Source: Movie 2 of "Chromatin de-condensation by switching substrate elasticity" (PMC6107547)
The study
The authors move human SW480 colorectal cancer cells back and forth between a soft polyelectrolyte multilayer film (about 20 kPa, called E20) and stiff glass, and examine cell survival, motility and chromatin organisation.

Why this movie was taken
It is the time-lapse of the first seeding on the soft film (1st E20), with no drug; other movies show cells on glass, on later E20 seedings or with drugs. Single panel: phase contrast (grey) overlaid with Hoechst 33342 nuclear DNA stain (blue; labelled H42 in the frame). The red arrow points to one cell singled out by the authors. One image every 15 min for 20 h (81 frames); the printed clock runs from 00:00 to 20:00 h. Scale bar 100 µm. The general methods say filming began after 24 h of culture on the substrate; it is not certain that this holds for this movie, so the printed clock may not count from seeding.

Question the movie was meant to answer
How do the cells look and behave over 20 h on the soft film, in shape, movement, nuclear staining and viability?

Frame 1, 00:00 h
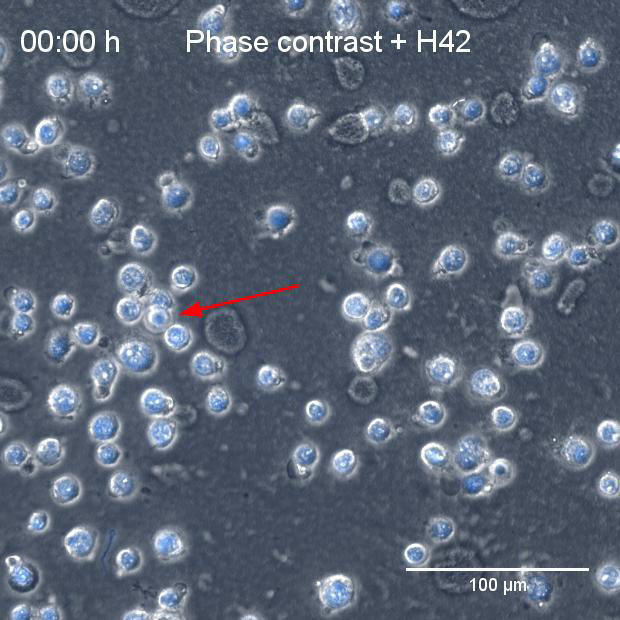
SW480 cells are epithelial-derived colorectal cancer cells that, on stiff glass, normally anchor through integrins, build actomyosin tension against the substrate and spread. That tension also reaches the nucleus through the cytoskeleton, so a film of about 20 kPa may alter nuclear shape and chromatin packing as well as adhesion. The movie asks whether cells on their first exposure to this film spread, move and stay alive. Film chemistry and hydration could matter as much as stiffness.

At the start, the cells are poorly spread: nearly all are spheres roughly 10–20 µm across with bright phase halos, single or in small clusters, and without broad lamellipodia. Many carry blebs or small protrusions, which could reflect cortical contractility on weak adhesion or early injury. Hoechst marks DNA in nearly every rounded cell and enters living cells too, so it does not report death by itself. Its texture differs, speckled in many nuclei and smooth in a few, suggesting varied chromatin states, though phase-bright granules overlie it. The arrowed cell, within a cluster, has a small, compact nucleus inside a clear rim. Scattered flat, granular outlines lack obvious Hoechst signal and are probably remnants of dead cells. Viability and motility cannot be judged from one frame.

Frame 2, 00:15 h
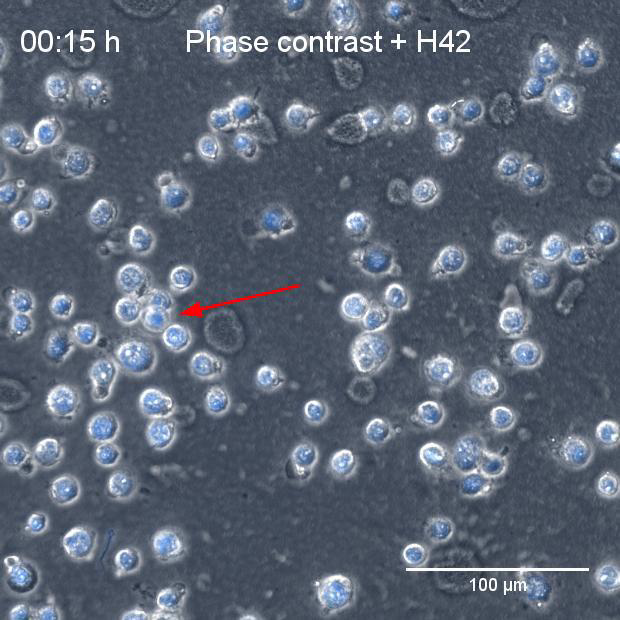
Two cells with smooth nuclei appear to start dying within these 15 minutes, while most of the others stay rounded and still. In both, the even Hoechst area turns granular and the outline dulls, and one bulges out a phase-dark bleb beside its nucleus. Such a fast change suggests that membrane or cytoplasmic integrity is failing, although a shift in height could contribute and no membrane-integrity marker is present.

Other cells are active in a healthier way. In the lower-right cluster, a cell that was a small sphere with a central nucleus becomes pear-shaped, sends out a short process, shows a broader Hoechst area and moves about 5 µm toward its neighbours. One cell of the upper cluster extends a thin spike. Probably actomyosin contraction and local actin assembly drive both, with adhesions too few to turn this into spreading.

The arrowed cell's clear rim narrows and its nucleus now looks larger and more diffuse, so the compact nucleus noted earlier was not a fixed, pyknotic state; rotation, a change of height or swelling could explain it. The flat remnants lie unchanged, as expected of dead material.

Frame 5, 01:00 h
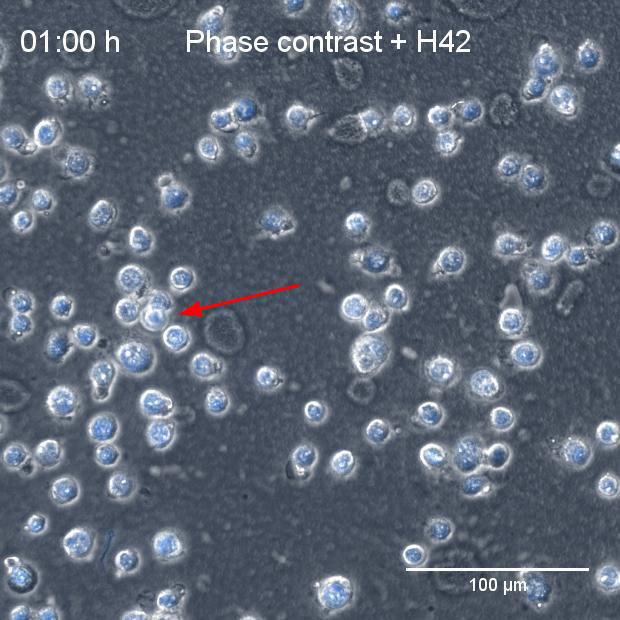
A wave of probable cell death continues, and it now takes in a third cell. The two cells with smooth nuclei finish their change by about 00:30: their Hoechst areas are dimmer and granular, and their outlines then stop moving. In the upper cluster, the cell that had put out a spike draws it back and shows a phase-dark bleb at 00:45. By 01:00 its bright halo has gone and its nucleus looks larger and darker. The granular sheet beside it loses its texture in the same 15 minutes, so it may have been this cell's own lamella, though a separate remnant breaking up is possible. Loss of halo with a swollen nucleus suggests membrane failure, but nothing here reports it directly.

In the lower-right cluster, the pear-shaped cell is still active. It withdraws its process, moves about 6 µm between 00:45 and 01:00 along its neighbour, and rounds up into a smooth, bright sphere. It does not divide, so rounding for mitosis is unsupported so far, and early injury is possible.

The arrowed cell again shows a wide clear rim around a compact, off-centre nucleus, reversing its change at 00:15. Rotation or a change of height explains this more easily than steady chromatin condensation. Most other cells stay round and in place.

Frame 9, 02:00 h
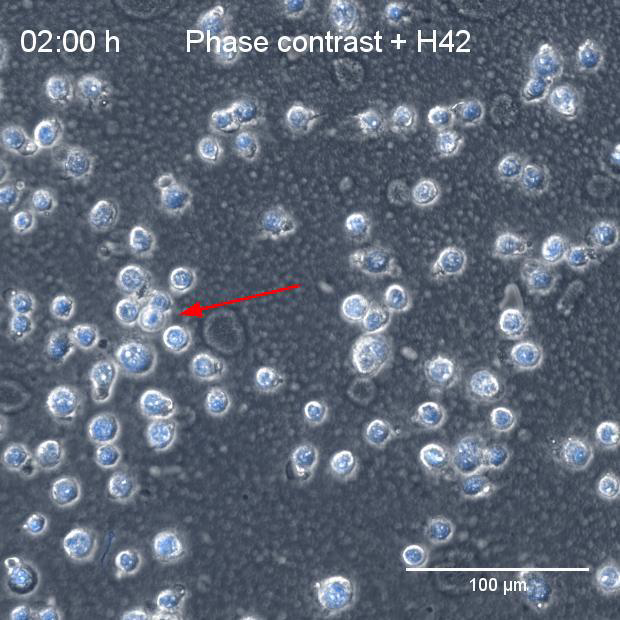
The clearest event is the abrupt collapse of a fourth cell. The lower-right cluster cell that had rounded into a smooth sphere loses its bright halo and tight outline between 01:00 and 01:15, then stays dull, smaller and motionless, with its Hoechst signal retained. The smooth swelling followed by sudden collapse suggests that its membrane failed, so its earlier rounding may have been injury rather than simple contraction. The upper-cluster cell that lost its halo at 01:00 becomes granular by 01:15 and also stops changing. The shared end state, a dull cell with a granular, dimmer nucleus, points to one way of dying, though there is no membrane-integrity marker to settle it. Nearly all the other cells are already round, speckled and still, which suggests that many had died before filming began.

The granular, flat outline beside the row of upper cells fades over about 30 minutes and is nearly gone, so dead remnants are not all inert, as I had implied; it probably broke up or detached. The film between cells becomes grainier while the cells stay sharp, perhaps from settling debris or film change.

The arrowed cell stays in its cluster, its nucleus shifting and changing apparent size without steady condensation, which still favours rocking or rotation over death.

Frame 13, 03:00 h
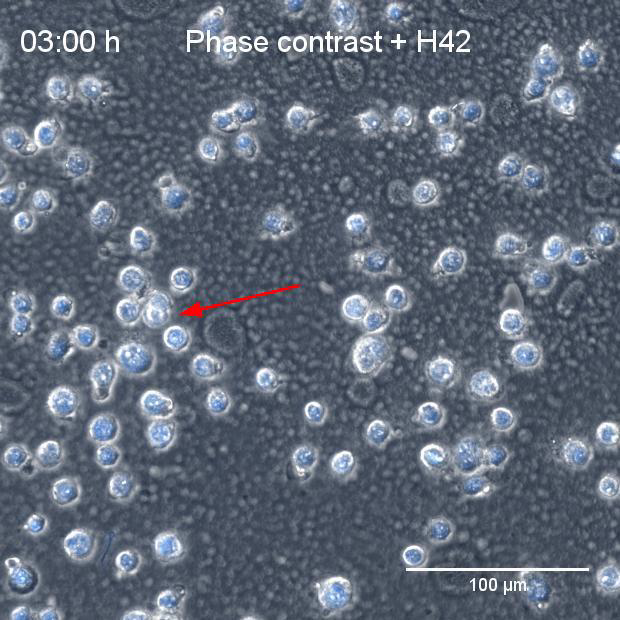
The arrowed cell is the only clearly active part of an otherwise static population. By 02:15 it has shifted about 2 µm toward its upper neighbour, drawing in its free edge, and it stays there through 03:00. Meanwhile its Hoechst signal fades, until at 03:00 the nucleus is hard to see behind bright cytoplasm and its boundary with the neighbour is blurred. Probably cortical contraction, together with cell-cell adhesion, pulls it against or partly over that neighbour and tilts the nucleus away from focus. Passive rolling is possible, and overlap in projection is not evidence of fusion. A weakening Hoechst signal is the opposite of what pyknosis would give.

Almost all other cells, including the four that changed earlier, keep their sites, shape and Hoechst signal, with no clear division or new collapse, though this does not prove whether they are viable. The film's droplet-like texture keeps strengthening while the cells remain sharp, which weakens focus drift as the explanation and favours a change in the hydrated film or material settling on it. Whether that affects adhesion cannot be told here.

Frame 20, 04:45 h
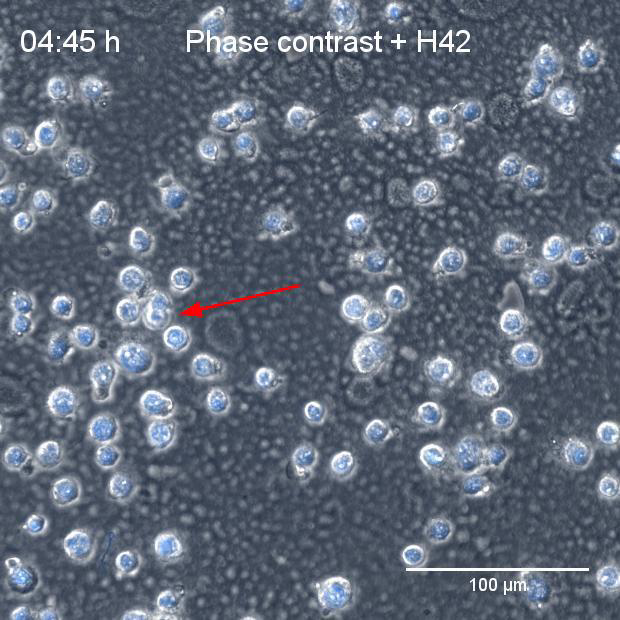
The arrowed cell makes its largest move so far, but the move does not lead anywhere. It stays pressed to its upper neighbour, with a faint nucleus, until 03:30, then expands its free edge again and regains a bright Hoechst area by 03:45. Between 04:00 and 04:15 it swings about 3 µm away from that neighbour and touches the cell below it, with a compact nucleus inside a clear rim. By 04:30 it is moving back, and at 04:45 its nucleus is a dimmer, off-centre patch. The clean parting at 04:15 shows that the blurred boundary at 03:00 was overlap, not fusion. The return of the Hoechst signal argues for a nucleus that tilts or changes height. Cortical contractions probably rock or rotate a cell held by its neighbours more than by the film, and no cell is clearly enclosed.

Nearly every other cell stays round, at its site and Hoechst-positive for these 105 minutes, with no clear division or new collapse. Such stillness fits weak traction on the film, but injured or dead cells could also look this way. The droplet-like texture becomes more distinct between cells without any accompanying change in spreading, so it gives no sign of improved adhesion.

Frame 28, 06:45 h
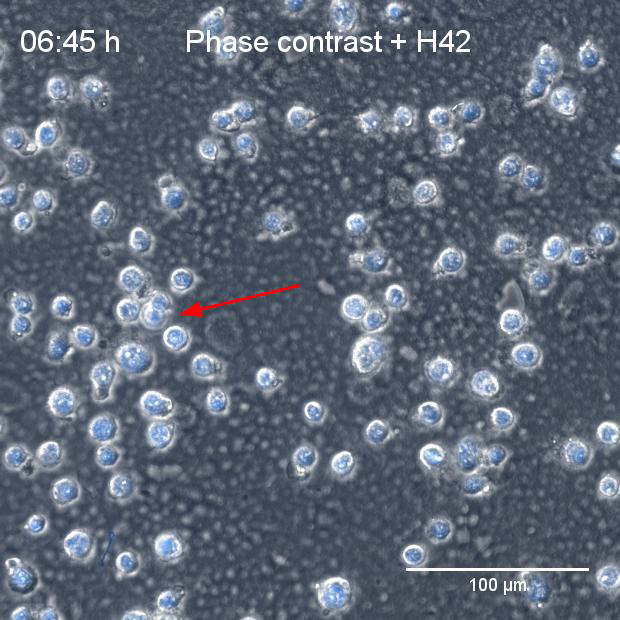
The population has become almost inert, with the arrowed cell the main exception. For two hours nearly all the other cells keep their site, round outline and Hoechst texture. Even irregular shapes persist, such as the cell below the arrowed cluster with a blunt process, and several bleb-bearing cells. Active blebs usually expand and retract within minutes, so these fixed protrusions point to a quiescent or dead cortex; my early attribution of blebbing to contractility probably does not hold for most cells. In routine culture SW480 cells double in roughly a day or more, so the absence of any clear division among about a hundred cells over nearly 7 h also suggests arrest or lost viability.

The arrowed cell still rocks: its compact nucleus broadens and shifts off-centre by 06:45, while the cell slides slightly over its neighbours. Probably residual actomyosin contraction drives this without traction on the film. Several flat remnants look fainter, through breakdown or a slight focus change.

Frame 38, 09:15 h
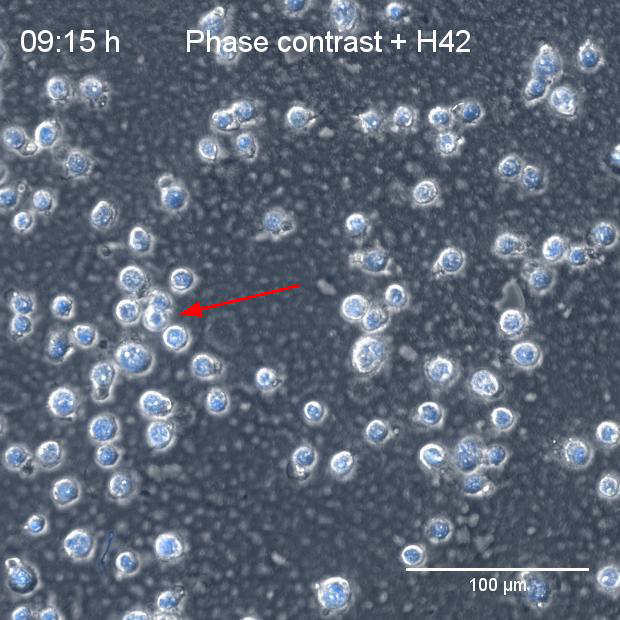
The arrowed cell remains the only clearly active one in an otherwise stalled population, and its activity still produces no travel. Its nucleus is broad at 06:45 and 07:15, then gives its brightest Hoechst signal of this interval at 07:45 to 08:00, when the whole cell and its nucleus are drawn out in one direction. From 08:30 the cell rounds up again, and by 09:00 the nucleus is a compact but dimmer area inside a clear rim, much the same at 09:15. A nucleus that becomes small while its signal weakens does not look like condensing chromatin, which should concentrate the stain. Rocking or a change of height explains it better, and earlier compact phases reversed.

Virtually all other cells keep their site, round outline, fixed blebs and Hoechst pattern for another two and a half hours, with no clear division, spreading or new collapse. This strengthens the case for arrest or lost viability over cells merely struggling for traction, but Hoechst alone cannot separate quiescent from dead cells that retain DNA. Some flat remnants near the upper cells fade further, probably by breakdown or detachment, although the softer film texture means focus may contribute.

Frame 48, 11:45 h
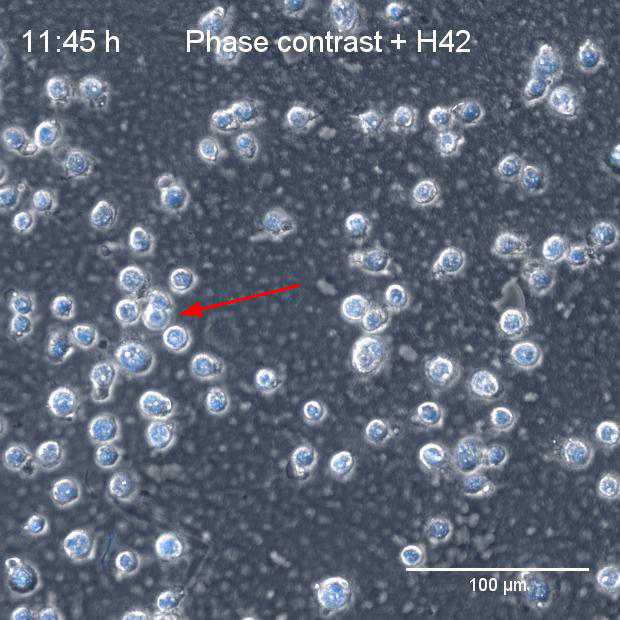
The population stays stalled while the arrowed cell remains active. Over these two and a half hours its nucleus sits as a compact Hoechst area inside a wide clear rim, shifting slightly, and by 11:45 it looks broader and paler within a rounder cell that still presses against its upper neighbour. The compact phase flagged at 09:15 therefore did not persist, which weakens chromatin condensation leading to death and favours repeated rocking or changes in height. Probably some cortical contractility, and so metabolism, survives in this cell.

Practically every other cell keeps its position, outline, fixed blebs and Hoechst texture, with no clear division, spreading or new collapse. Nearly 12 h without displacement also suggests that these round cells are held at least loosely by the film or by neighbours, because freely resting spheres would probably drift. Weak, passive attachment fits dead or quiescent cells equally well, and Hoechst cannot separate the two.

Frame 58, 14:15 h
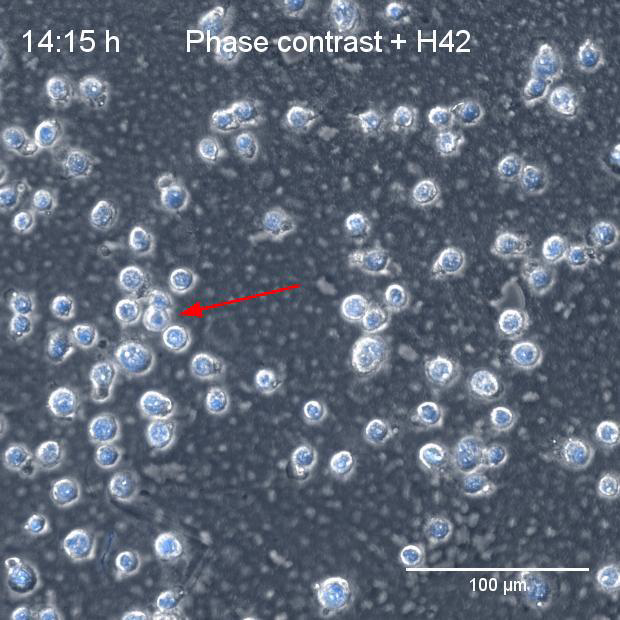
The system barely changes over these two and a half hours. The arrowed cell still works against its neighbours without gaining any grip on the film. Its nucleus, broad at 11:45, draws into a compact Hoechst area inside a clear rim by about 13:30. By 14:15 it remains small, while the cell's outline is softer and slightly less circular, still pressed against the upper neighbour. The immediate neighbours stay still, which argues against drift or medium flow and favours forces generated within this cell, probably residual cortical contraction. The softer outline could be a change in height or the start of decline. One frame cannot decide, and the nucleus has reversed such compaction before.

Virtually every other cell keeps its site, round outline, fixed blebs and Hoechst texture, with no clear division, spreading or new collapse. Persistent Hoechst signal means that DNA is retained, not that these cells are alive, so the prolonged stasis still fits either deep quiescence or death without disintegration.

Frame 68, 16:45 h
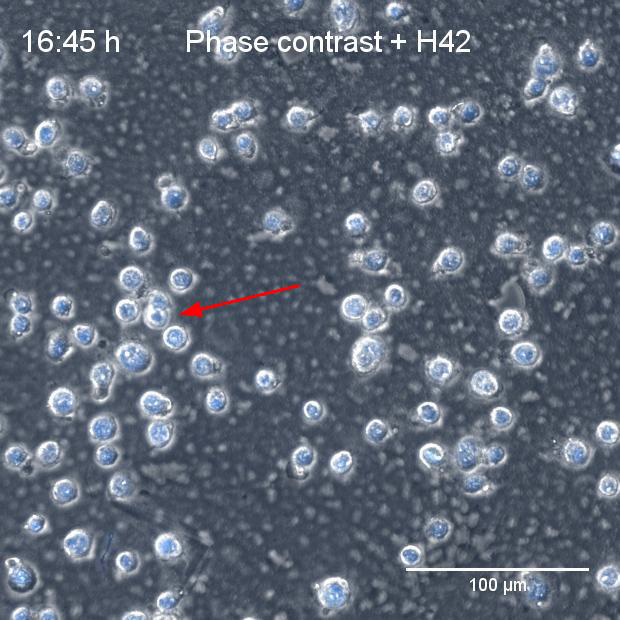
The arrowed cell stays active more than 16 h into the recording, and its force still goes into its neighbour rather than into travel over the film. Its softened outline at 14:15 does not lead to collapse: by 15:30 the cell is rounder, with a compact nucleus inside a wide clear rim. By 16:45 it fits closely against the upper neighbour, the two sharing an almost continuous outer contour while their Hoechst areas remain separate. This weakens the decline I raised at 14:15 and fits continued cortical contraction, probably with cell-cell adhesion holding the pair together. Partial overlap in height could look the same, and neither fusion nor engulfment is shown.

The other cells again keep their sites, round outlines, fixed blebs and Hoechst texture, with no clear division, spreading or new collapse. The arrowed cell's persistence suggests that conditions on the film still permit some cell activity, but it does not show that its motionless neighbours are alive.

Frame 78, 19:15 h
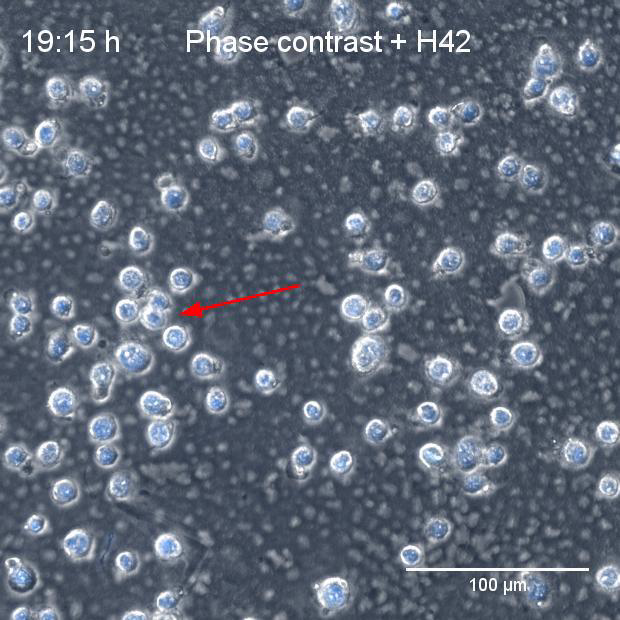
The arrowed cell is still mechanically active after 19 h, and it changes partner contacts rather than position on the film. The nearly continuous contour it shared with its upper neighbour at 16:45 opens into two more distinct outlines, as the cell shifts by only 1–2 µm and comes closer to the neighbour on its other side. That reversal supports a temporary contact or overlap, and argues against fusion or progressive engulfment. Its nucleus is compact and dark inside a clear rim at 17:00, turns paler and less distinct from 17:30 to 18:45, and by 19:00 to 19:15 is broad and well defined again. Another reversal this late weakens irreversible condensation further and fits rocking or a height change, probably driven by residual cortical contraction while the film offers little traction.

Almost all other cells keep their sites, round outlines, fixed blebs and Hoechst texture, with no clear spreading, division or new collapse. The population has therefore shown neither proliferation nor migration for nearly the whole recording, but deep quiescence and death with retained DNA remain unresolved without a viability marker.

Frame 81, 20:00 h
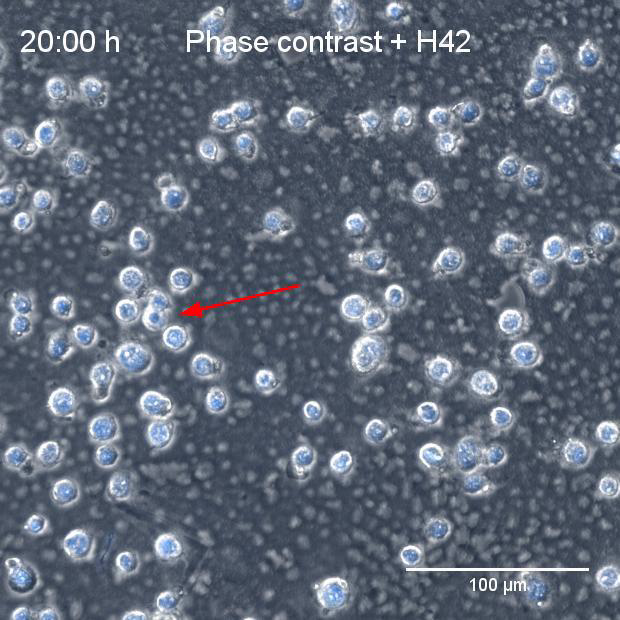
The arrowed cell is still active at the end and goes back to its upper neighbour, so the separation at 19:15 was as temporary as the contact before it. By 19:30 it has pulled away from the neighbour on its other side. By 20:00 it presses against the upper cell in a nearly continuous outline, and its broad nucleus is again a compact, off-centre Hoechst area inside a clear rim. This fits rocking or rolling, probably driven by cortical contraction, with little grip on the film.

The other cells do not visibly change. Over 20 h this population stays round, essentially does not migrate and shows no clear division, and the only other cells seen to change state are the four that went dull and granular in the first 75 minutes. One persistently active cell among about a hundred static ones suggests a rare survivor in a largely dead population. In another of the authors' recordings on E20, most cells stay rounded yet keep moving and changing shape, so a round shape on this film need not mean stillness. Retained Hoechst cannot distinguish death from deep quiescence, and without a stiff control in this movie, softness cannot be assigned as the cause.

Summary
SW480 cells normally spread by linking actomyosin to the substrate through integrins. On the first E20 exposure about a hundred cells begin as spheres, singly or in clusters, and none spreads in 20 h. Most are already motionless at the start. Activity beyond the arrowed cell is confined to the first 75 minutes, when four cells lose their smooth look one after another and become dull, granular and still. Two with smooth nuclei change from 00:15, an upper-cluster cell that had put out a spike changes at 01:00, and a lower-right cell that had moved several micrometres and rounded up collapses by 01:15. Membrane failure is the likely cause. From about 02:00, nearly every cell keeps its site, blebs and Hoechst pattern, typically within half a micrometre. The arrowed cell is the exception: to 20:00 it changes nearly every 15 minutes, its nucleus alternating between broad and compact and the cell meeting and leaving neighbours within a few micrometres, most abruptly around 04:15. Residual cortical contraction probably rocks it without traction. Flat, dead-looking remnants fade, while the film between cells becomes coarsely droplet-textured. I saw no clear division.

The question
The movie answers partly. Shape and movement are clear: cells stay rounded, unspread and almost in place, with only the arrowed cell persistently active. Hoechst marks DNA in nearly all rounded cells throughout, usually with a stable, often speckled pattern, but phase-bright granules overlie it, so chromatin state cannot be read with confidence. Viability is inferred: fixed blebs, no division and four early collapses suggest that most cells are dead and that the arrowed cell is a rare survivor, as the authors also label it. In their recording that appears to be on glass every cell sampled stays active, and in another on E20 most do while many remain round, so rounding or weak adhesion alone does not explain the stillness here. In earlier work on films of this composition, stiffness of 50 kPa or less caused massive death of mitotic SW480 cells, only about 10% progressed in mitosis on E20, and β1-integrin engagement was unchanged [PMC3805547]. This movie has no death marker, stiff control or certain seeding time, so neither death nor softness as its cause is established by it.

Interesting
First, nuclear texture may separate live from dead cells. All four cells that stopped moving went to a granular, dimmer Hoechst area as they did so, while the active arrowed cell never became granular. Confidence is moderate, since some smoother nuclei sit in static cells and phase granules contribute to the texture. Propidium iodide or annexin V with confocal Hoechst imaging would test it.

Second, the arrowed cell's repeated compact-to-broad nuclear changes probably reflect rocking or height changes rather than reversible chromatin condensation: its Hoechst signal also fades and returns, and is not consistently brighter when the nucleus looks small. Confidence is moderate. Z-stacks with labelled histone and membrane would distinguish these, and blebbistatin would test whether myosin drives the motion.

Third, the film's droplet-like texture appears from about 01:00, is strong by 04:00 to 05:00, softens until about 11:00 and returns coarser by 20:00, while cells remain fairly sharp. In the other E20 recording it stays nearly constant. The multilayer may be rearranging or binding medium or material from dead cells, so the cells' surface could change with time. I am fairly sure of the texture but not its origin. Cell-free films, labelled polyelectrolytes and repeated stiffness measurements would test this.

